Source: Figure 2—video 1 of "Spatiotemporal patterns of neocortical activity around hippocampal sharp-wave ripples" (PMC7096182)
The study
The authors image activity over much of the dorsal neocortex of mice while recording from the CA1 region of the hippocampus, during natural sleep or urethane anaesthesia, and ask how the two relate around sharp-wave ripples (SWRs, brief 100–250 Hz hippocampal oscillations).

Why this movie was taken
It is an example of SWR-triggered averaging under urethane. The right hemisphere of a C57BL/6J mouse was stained with the voltage-sensitive dye RH-1691 and imaged through a large craniotomy at 100 Hz. This is an average over many SWRs, not a single event. Top: cortical map; colour is mean z-scored ΔF/F0 (band 0.5–6 Hz), from -0.15 (black/dark blue) to 0.7 (red/white). Arrows mark lateral (L, right) and posterior (P, down), so the midline side is at left; the white dot is probably bregma, as in the paper's figures. Scale bar 1 mm. Bottom: mean hippocampal LFP (blue, mV), with a red vertical line marking the current time. The clock runs from -1.00 to 1.00 s; 0 is the SWR centre.

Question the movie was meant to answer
Does neocortical voltage activity change around hippocampal SWRs, and if so where and when?

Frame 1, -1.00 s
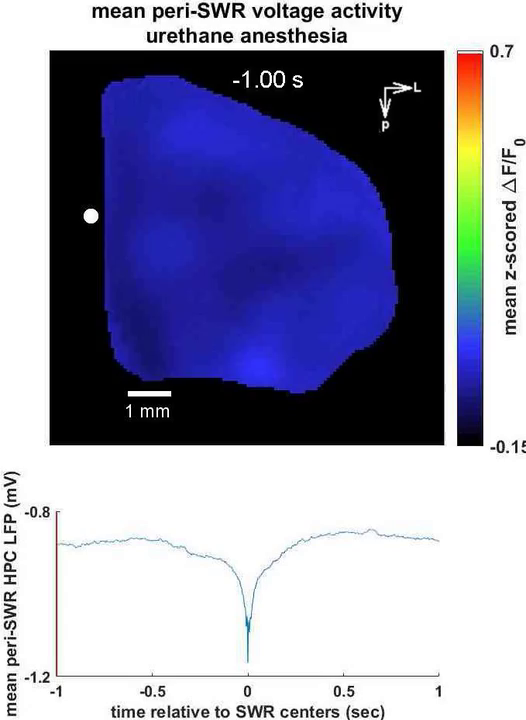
The two partners here are the neocortex and the hippocampus beneath it, which exchange signals through the entorhinal and retrosplenial cortices, among other routes. RH-1691 sits in neuronal membranes and reports their voltage, mostly summed subthreshold potentials in the dendrites and axons of superficial layers. The window spans much of the right dorsal hemisphere, probably from midline retrosplenial and visual cortex at the back to motor and somatosensory areas further forward and lateral. In other work, cortical networks under urethane alternate between depolarised up states and hyperpolarised down states. In CA1, SWRs arise when recurrently connected CA3 cells fire together, exciting pyramidal cells and interneurons that generate the ripple. Aligning many SWRs asks whether cortical depolarisation is tied to them, and whether it leads or follows.

One second before the ripple, the cortex shows little consistent relation to the coming event: mean voltage lies close to zero everywhere, with only faint unevenness, such as a slightly higher spot at the posterior edge. The mean CA1 LFP is also near its plateau, far from the sharp deflection at zero. This does not mean the cortex is silent; up and down states at random phases cancel in the average, and the weak patches are probably residual fluctuation.

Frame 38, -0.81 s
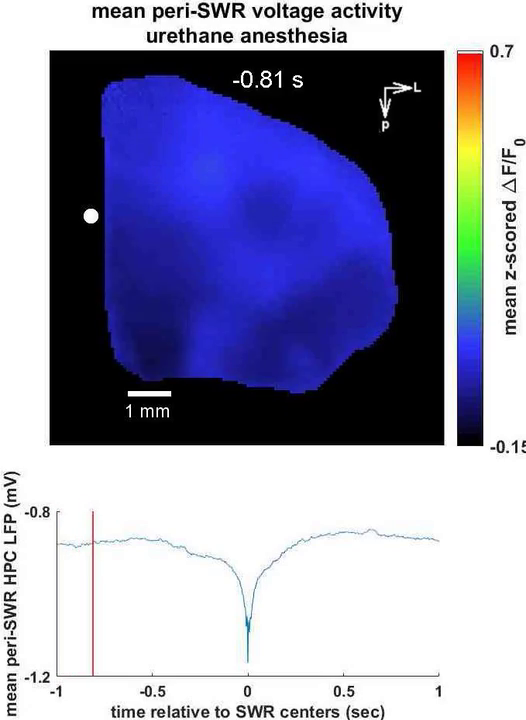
The cortex is still only loosely tied to the coming ripple, but its mean voltage is no longer quite uniform. Anterior and anterolateral cortex, probably motor and somatosensory areas, drifts up slightly over about 150 ms, to roughly 0.08. The weak posterior patch first broadens and then fades. The posteromedial corner, probably retrosplenial with adjoining visual cortex, starts slightly below zero, rises toward it by about -0.88 s, and then sinks to about -0.09 in the last 60 ms or so. All of this stays near the bottom of the scale, while the mean CA1 LFP remains on its plateau.

The slow, smooth drift is what a 0.5–6 Hz signal would show as up and down states incompletely cancel, so chance remains a sufficient explanation. The posteromedial dip could instead mean that ripples tend to follow a particular phase of the urethane slow oscillation, with more trials in a down state here. That would become convincing only if the dip deepens or reverses in an orderly way as the ripple approaches.

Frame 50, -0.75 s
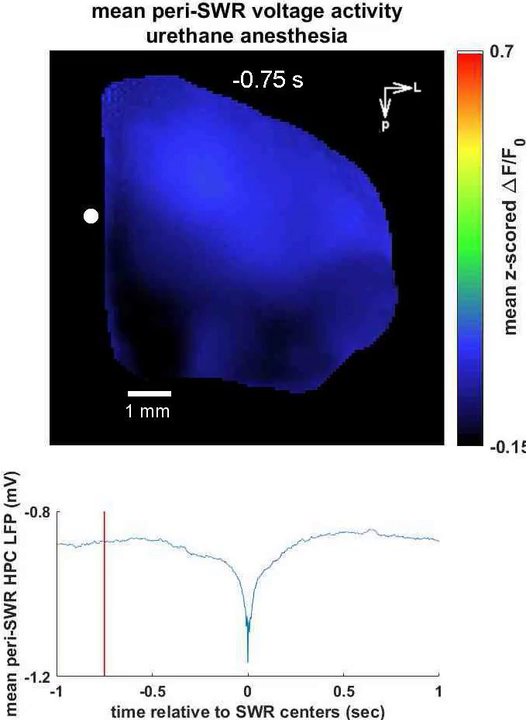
The posterior cortex moves further into relative hyperpolarisation while anterior cortex does not, so the two halves of the hemisphere now diverge. The posteromedial dip, probably in retrosplenial and adjoining visual cortex, deepens steadily toward the bottom of the scale and extends forward along the midline. A second low patch grows separately at the back, probably in visual cortex, with a less negative strip between them. Anterior cortex stays slightly above its surroundings, and a small low spot within probable somatosensory cortex fills in.

The deepening meets part of the earlier test for a real phase relation: more trials may be in, or entering, down states posteriorly at this lag. Two separate low patches suggest regional withdrawal of synaptic drive more than one wave spreading from the midline. Still, the amplitudes are small, and 0.5–6 Hz filtering makes even chance fluctuations evolve smoothly over 60 ms. The mean CA1 LFP remains on its plateau, so no hippocampal change visibly accompanies this.

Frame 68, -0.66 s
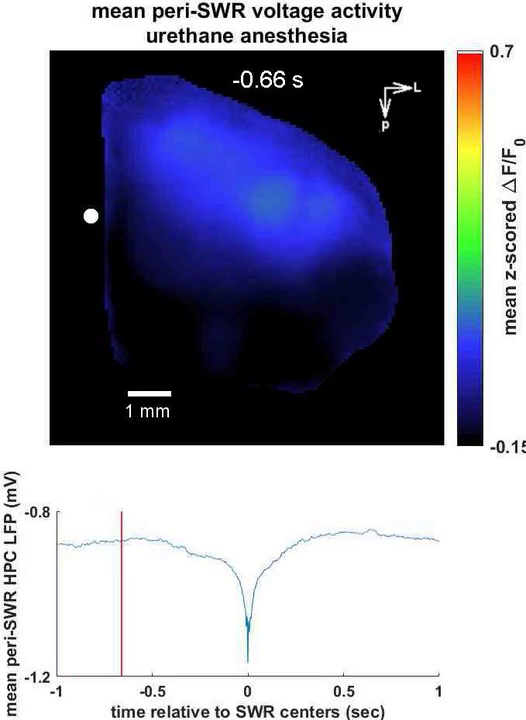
Lateral somatosensory cortex now depolarises on average while posterior cortex sinks further, so the hemisphere is split more sharply front to back. A small focus, probably in primary somatosensory cortex, appears near -0.72 s and strengthens in place. By -0.66 s a weaker focus stands just lateral to it, possibly secondary somatosensory cortex, and a third rise lies anteromedially, probably in motor cortex. These areas are known to be reciprocally connected, so shared up-state drive could raise them nearly together; separate foci fit this better than one travelling front.

Behind them, the two posterior dips widen and nearly join, leaving only a dim strip between them. Much of this tissue has reached the bottom of the scale, which hides any deeper fall.

This orderly, opposite-signed growth weakens the chance explanation, though the peak is only about 0.12 and no trial-to-trial variability is shown. The mean CA1 LFP stays on its plateau, so any coupling this early would more likely reflect network state than ripple output.

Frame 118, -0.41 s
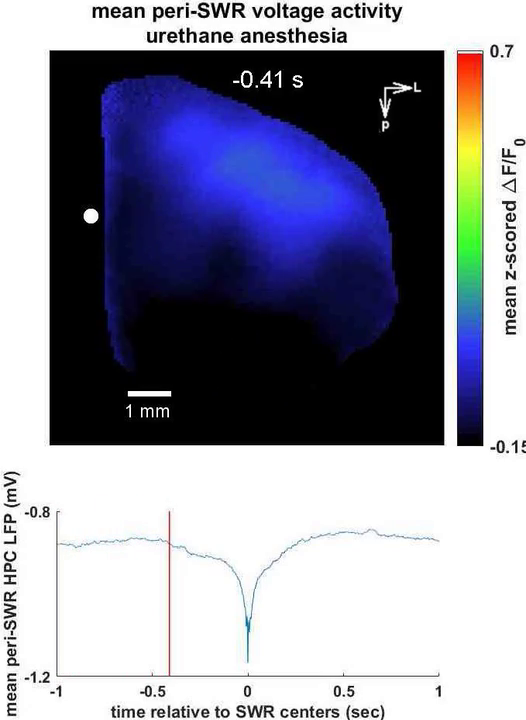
Posterior cortex passes through its broadest relative hyperpolarisation and begins to recover from its edges, while anterior and lateral cortex stays modestly depolarised. By -0.62 s the strip between the posterior dips has sunk too, joining them. The low zone then pushes forward along the midline and into a notch, probably in parietal association cortex, and is widest near -0.5 s. By -0.41 s its front has retreated and posterolateral tissue has lifted off the floor; the core remains clipped, so its true minimum is hidden.

Ahead of it, the somatosensory and motor foci fuse into one band by -0.58 s, fade by -0.50 s, then partly rebuild laterally. Reciprocal connections could recruit these areas together, but such small fluctuations may be residual averaging.

The orderly fall and start of reversal favours ripples following a preferred phase of the posterior slow oscillation, probably a down state giving way to an up state. The mean CA1 LFP is only just leaving its plateau, so most of this cortical change precedes any clear hippocampal deflection.

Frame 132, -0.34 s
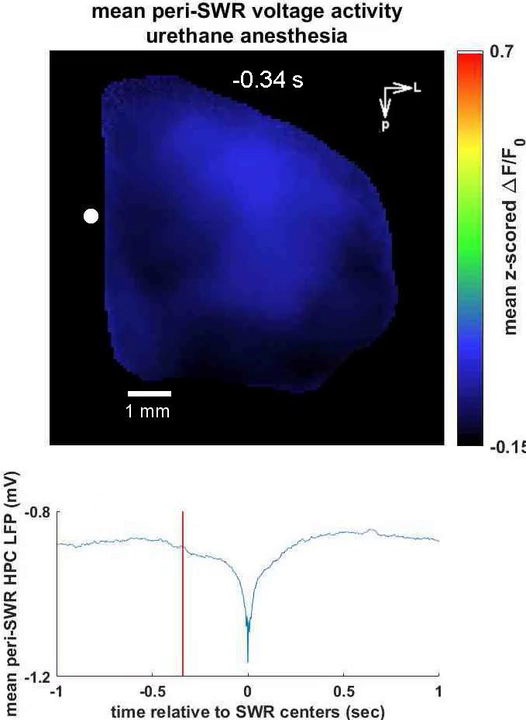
Posterior cortex comes out of its deepest average hyperpolarisation as the anterior depolarisation decays, so the front-to-back split narrows within about 70 ms. The clipped posterior core shrinks until only dim remnants remain near the back edge. The former notch, probably parietal association cortex, fills in as a tongue of higher voltage reaches back from somatosensory cortex. The posteromedial corner, probably retrosplenial, rises separately, with a low patch persisting between it and the tongue. Recovery from more than one site fits synaptic drive returning regionally better than a single wave rolling back from the front.

This extends the reversal seen earlier, probably as more trials leave the posterior down state. However, posterior voltage is still about -0.09 to -0.13, so it is not yet an up state, and mixed phases across trials could also flatten the map. The mean CA1 LFP has fallen only slightly, so the cortical recovery precedes the main hippocampal deflection.

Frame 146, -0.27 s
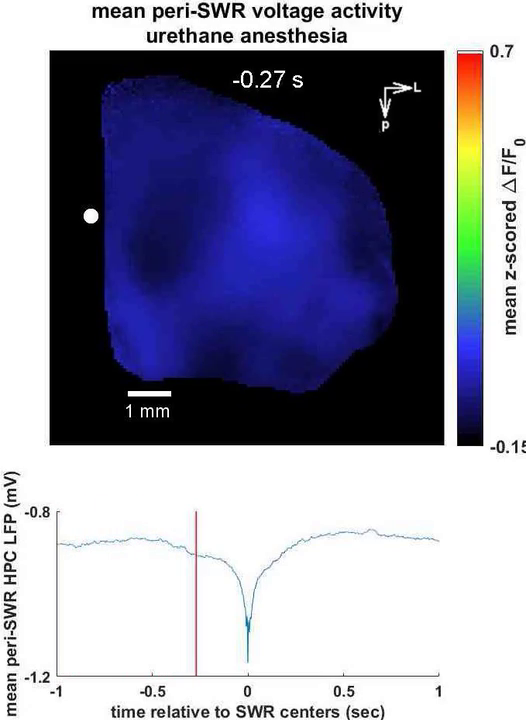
Posterior cortex keeps leaving its average hyperpolarisation, now region by region, as the depolarised zone withdraws from the front. The posteromedial corner, probably retrosplenial with medial visual cortex, strengthens into a distinct patch. From about -0.30 s, posterolateral cortex, possibly auditory or temporal association areas, rises too and joins the central zone. Only small low remnants stay at the back edge, probably in visual cortex.

Anterior cortex fades, and the peak re-forms about 1 mm further back, probably within somatosensory cortex. The zone first evens into a front-to-back band before this focus emerges, so decay in front with local growth behind explains the shift at least as well as a travelling crest. A low patch persists between it and the midline, possibly hindlimb or parietal cortex, easing only slightly by the end.

Returning up-state drive at separate sites remains the likelier account, though amplitudes are still small. The mean CA1 LFP steps down slightly onto a shallow shelf, so hippocampal and cortical states may be starting to shift together, well before the ripple.

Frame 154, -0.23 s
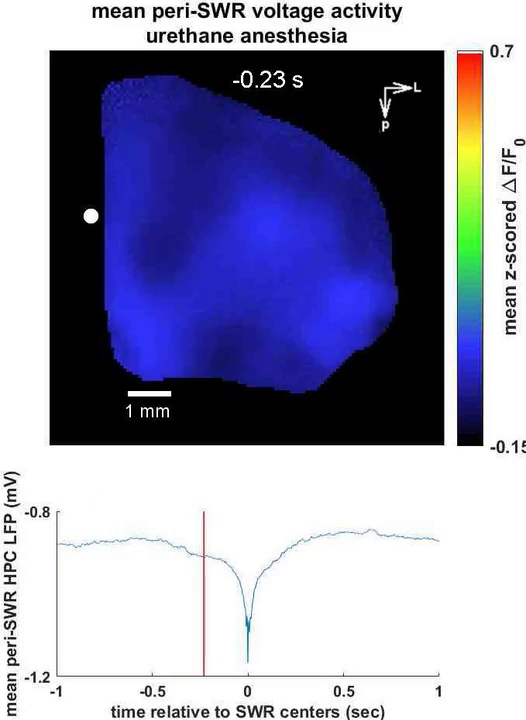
Average depolarisation now builds across much of the hemisphere at once, strongest in three separate regions. Posterolateral cortex, possibly auditory or temporal association areas, climbs fastest and within 40 ms matches or passes the somatosensory focus, which brightens and broadens in place. The posteromedial corner, probably retrosplenial, also strengthens, and a raised strip now runs forward from it along the midline, probably into cingulate or medial motor cortex. Between these regions, the low patch in possible hindlimb or parietal cortex fills in, while probable visual cortex at the back edge lags.

Growth in place at distant sites supports the regional return of up-state drive over a crest rolling back from the front. Midline and lateral areas belong to partly distinct cortical networks, so a common subcortical or slow-oscillation influence could be raising both, though the map cannot show this. The foci are only just above zero, and the mean CA1 LFP stays on its shelf, so this rise precedes the steep hippocampal deflection.

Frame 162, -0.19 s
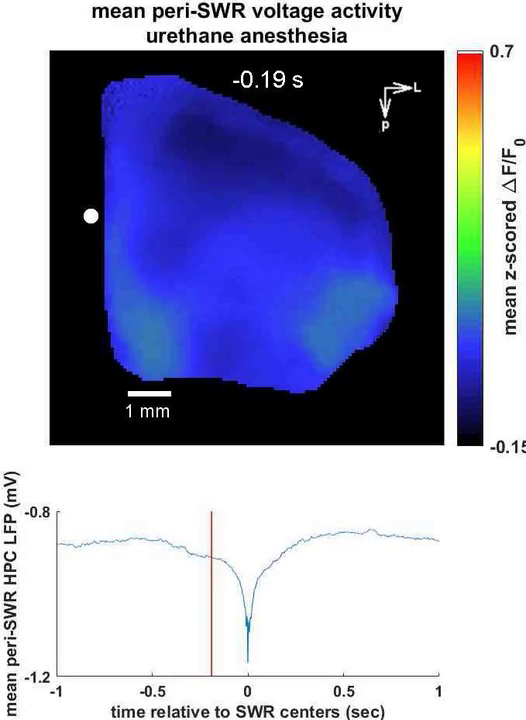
Posterior cortex now moves clearly above zero while anterolateral cortex sinks, reversing the front-to-back split seen near -0.66 s. The posterolateral focus, possibly auditory or temporal association areas, and the posteromedial corner, probably retrosplenial, climb almost in step from about 0.06 to 0.13-0.14 within 40 ms. The midline strip strengthens forward at the same time. Probable visual cortex between the two foci fills in but still lags.

Meanwhile the somatosensory focus flattens and loses its front edge. The low zone in probable motor cortex, already near -0.06, hardly deepens but spreads across anterolateral cortex, probably as more trials enter a down state there. The two posterior sites climb in place, far apart and together, so a wave carried from one to the other, or back from somatosensory cortex, looks unlikely; a shared drive would fit better.

In other work, bursting subicular neurons excite superficial retrosplenial cortex directly (PMC7181800), yet in sleeping mice retrosplenial cortex also becomes active before ripples (PMC7007963). Its rise here could therefore reflect a network state that favours ripples. The mean CA1 LFP has barely moved from its shelf; this timing fits cortex leading but does not show that it drives CA1.

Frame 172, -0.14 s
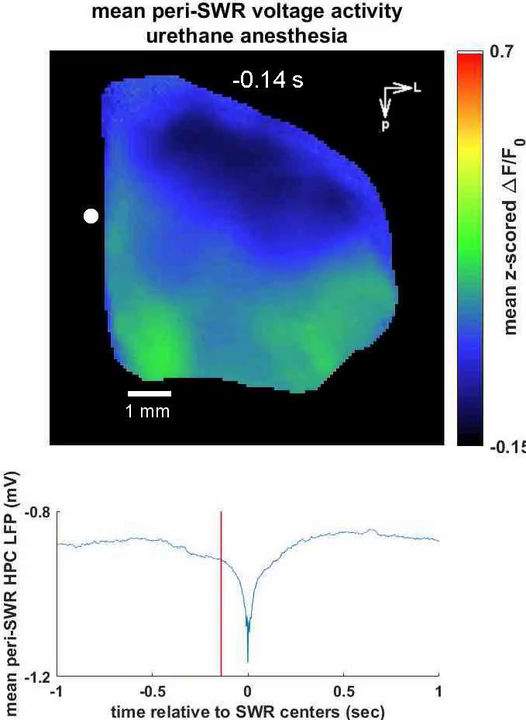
Posterior cortex now depolarises as one connected band, climbing at a nearly constant rate of about 0.02 per 10 ms. The posteromedial corner, probably retrosplenial, pulls ahead of posterolateral cortex and leads at roughly 0.25, while its strip strengthens forward along the midline. Probable visual cortex, which had lagged, fills in across the gap, helped by medial spread from the lateral site. Local connections may therefore now be recruiting tissue between two regions that first rose separately.

Anterior cortex moves the opposite way: the low band deepens only slightly, to about -0.08, but pushes back over the former somatosensory focus, sharpening the border. More trials are probably in a down state there while up-state drive builds behind.

The mean CA1 LFP only begins to bend off its shelf, so the cortical rise still appears to lead. If the 0.5–6 Hz filter is zero-phase, however, it could smear a larger later response backward and deepen the anterior trough ahead of a rise.

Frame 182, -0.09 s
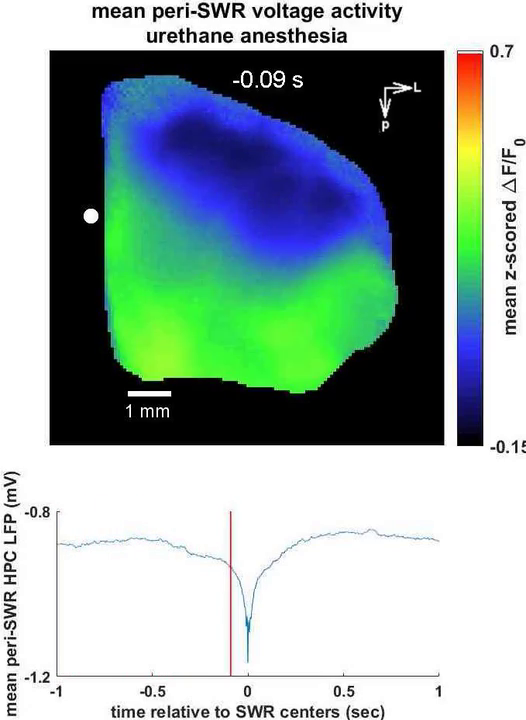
Posterior cortex is now being recruited into a common depolarisation while frontolateral cortex is held back. The posteromedial focus, probably retrosplenial with medial visual cortex, still leads and climbs from about 0.25 to 0.38 in 50 ms. The lagging visual gap fills to about 0.3, and the posterolateral peak broadens and shifts medially, probably into lateral visual cortex. Recurrent excitation between neighbouring areas, or a shared input, could close the gap this way. The midline strip strengthens and now continues more weakly, at about 0.15, past bregma to the anteromedial tip, probably medial motor or cingulate cortex, as might be expected if a connected retrosplenial–cingulate network shares the up-state drive.

Anterolateral and somatosensory cortex stop sinking. The low zone loses ground posteromedially, as probable parietal and hindlimb cortex rises, while its lateral border stays steep and its core low. This looks like uneven recruitment rather than a front sweeping evenly forward.

The mean CA1 LFP is now bending downward, with its steepest fall still ahead. Posterior cortical build-up therefore overlaps hippocampal onset, so the earlier apparent lead is becoming joint change; filter smearing remains possible.

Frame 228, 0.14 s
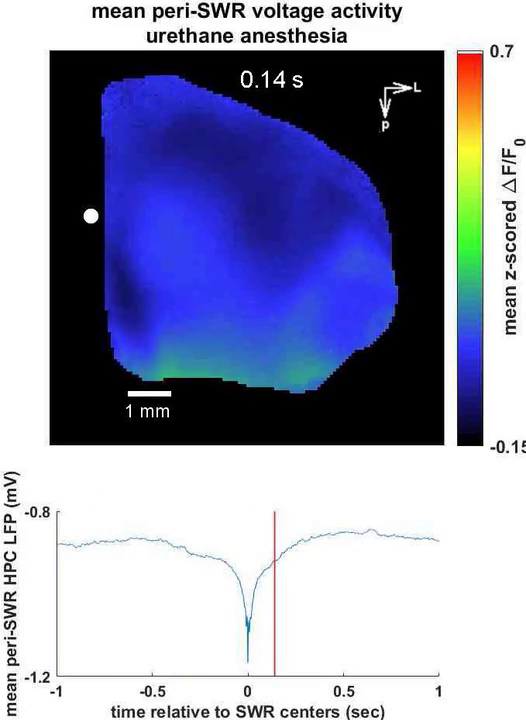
Retrosplenial and adjoining medial visual cortex, if the map is read correctly, now depolarise far more than other regions and then rapidly lose that drive. The posteromedial focus surges from about 0.38 to 0.64 at -0.02 s and exceeds 0.7 by 0.01 s, where clipping hides its true peak. The second focus, now in probable lateral visual cortex, reaches about 0.46.

Regions do not peak together. Anterior midline and far posterolateral cortex turn over about 25-45 ms before the ripple centre and most visual cortex near zero, but the posteromedial focus keeps rising until 0.01-0.02 s. Both structures could share a network state, with ripple output through the subiculum adding a late component to the retrosplenial response; averaging cannot separate these.

The focus is still near 0.65 at 0.06 s, then collapses. The midline strip just in front of it dims first and is a trough by 0.14 s, while weak depolarisation lingers along the back edge. Local inhibition or a return to a down state could produce this, though filtering may exaggerate the undershoot. Frontolateral cortex stays low throughout and dips again to about -0.1 near 0.02 s, as posterior cortex peaks, so an anterior rise immediately after the ripple does not explain its earlier trough.

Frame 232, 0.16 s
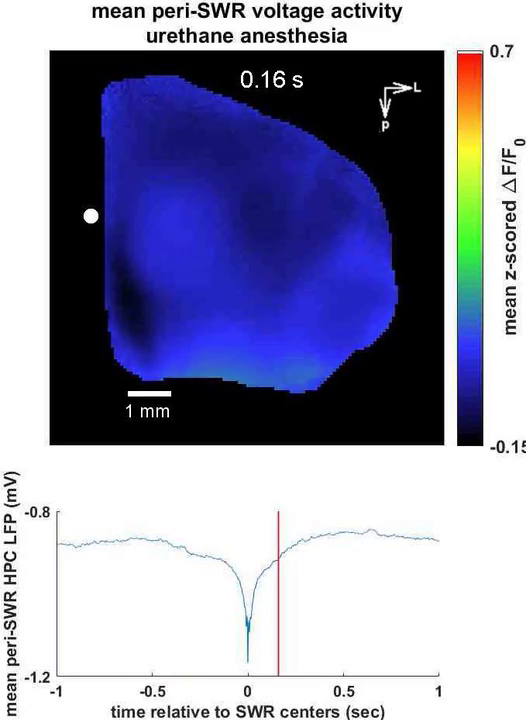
Posterior cortex loses most of its remaining depolarisation, while midline cortex, probably retrosplenial, moves into a deeper average trough. Over 20 ms the residue along the back edge, probably visual cortex, falls from a little under 0.2 to just above 0.1. The midline trough deepens from about -0.06 to -0.12, close to the bottom of the scale, and lengthens backward toward the site of the former peak. Medial cortex therefore leaves the shared depolarised state ahead of neighbouring visual cortex.

An earlier or stronger return to a down state there would fit this order, perhaps with inhibition recruited by the large response. In sleeping mice, some retrosplenial interneurons fire more just after ripples while most excitatory cells fire less (PMC7007963). Filter undershoot can deepen any such trough, but it should scale with the local peak. The trough lies in front of the highest focus, where the peak was about 0.4–0.5, much like that of visual cortex, so the earlier medial fall is probably real.

Elsewhere, probable parietal and hindlimb cortex dims but remains a weak island, and frontolateral cortex stays low with no delayed rise. The mean CA1 LFP is still climbing smoothly toward its plateau, so this cortical fall has no matching new hippocampal deflection.

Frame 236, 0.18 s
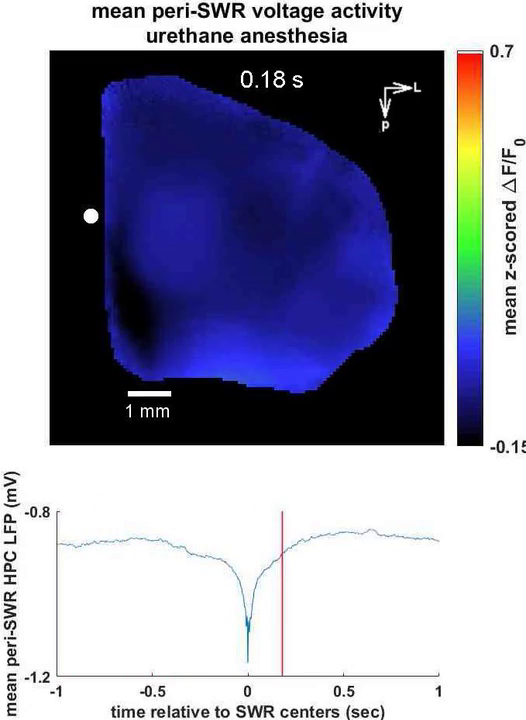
Most of the imaged hemisphere now loses depolarisation together, and the posteromedial corner, site of the former peak, falls fastest, from about zero to -0.09 in 20 ms. Just in front of it, the midline trough in probable retrosplenial cortex reaches the bottom of the scale, widens laterally and extends nearly to the back corner. The residue in probable visual cortex falls below about 0.1 but remains the highest region, so the medial-before-visual order persists. The parietal–hindlimb island and posterolateral cortex sink to slightly below zero, and anterior cortex also dips a little.

A fall shared by regions with very different earlier responses fits more trials entering a down state, probably as recurrent excitation wanes; in other work, activity-dependent potassium currents help end up states. Filter undershoot could still exaggerate the retrosplenial trough, but explains the anterior dip less readily, because no large peak preceded it there. The anterior change is small, however. Mean CA1 LFP keeps recovering smoothly, with no new deflection to match the cortical fall.

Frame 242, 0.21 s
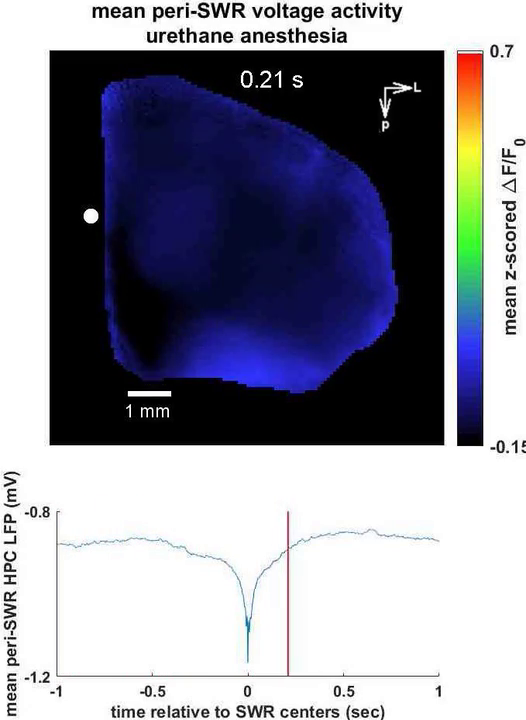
The hemisphere moves further into a shared average hyperpolarisation, while probable visual cortex at the back edge holds out. Over 30 ms, somatosensory and central cortex sink close to the bottom of the scale, and the parietal–hindlimb island fades to a faint remnant below zero. The retrosplenial trough spreads laterally behind that island and reaches the posteromedial corner.

The somatosensory fall is now substantial, and this area had no large peak at the ripple. That favours a widespread shift of trials toward a down state over filter undershoot alone, although undershoot may still deepen the retrosplenial trough.

Visual cortex stays slightly above zero with little further loss at its core, even as its flanks dim and the patch narrows. Some local synaptic drive probably persists there, or some trials leave the up state later; the average cannot distinguish these. The mean CA1 LFP keeps climbing toward its plateau, so no new hippocampal deflection accompanies the cortical fall.

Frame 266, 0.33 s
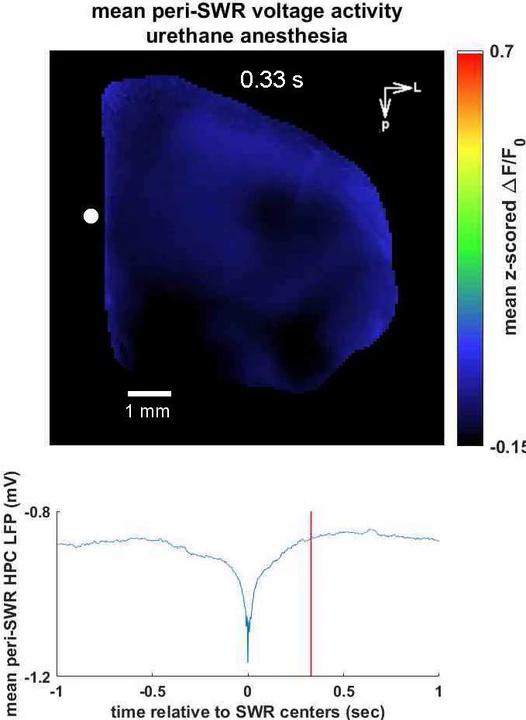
Anterior cortex comes back toward zero from its average hyperpolarisation while visual cortex finally enters it, so the front-to-back split seen before the ripple returns. Somatosensory and central cortex bottom out near 0.25-0.28 s. Anterior and anterolateral cortex then rises to about -0.03 to -0.05. Parietal–hindlimb cortex has only begun to follow by 0.33 s, still at about -0.1 or lower, and a low pocket remains within probable somatosensory cortex. Visual cortex, the last holdout, loses its residue steadily from 0.23 s as the posteromedial trough takes in the back edge. A separate posterolateral dip deepens from about 0.25 s, with a dim strip between the two, much as near -0.66 s.

The shared fall was therefore brief and staggered: most trials probably enter the down state later in visual cortex, just as up-state drive begins to return anteriorly. Similar posterior troughs on both sides of the ripple fit one sitting on a posterior slow-oscillation crest, although band-pass filtering can add side troughs around a sharp peak. The mean CA1 LFP is back at about its pre-ripple plateau, so this redistribution occurs without a new hippocampal deflection.

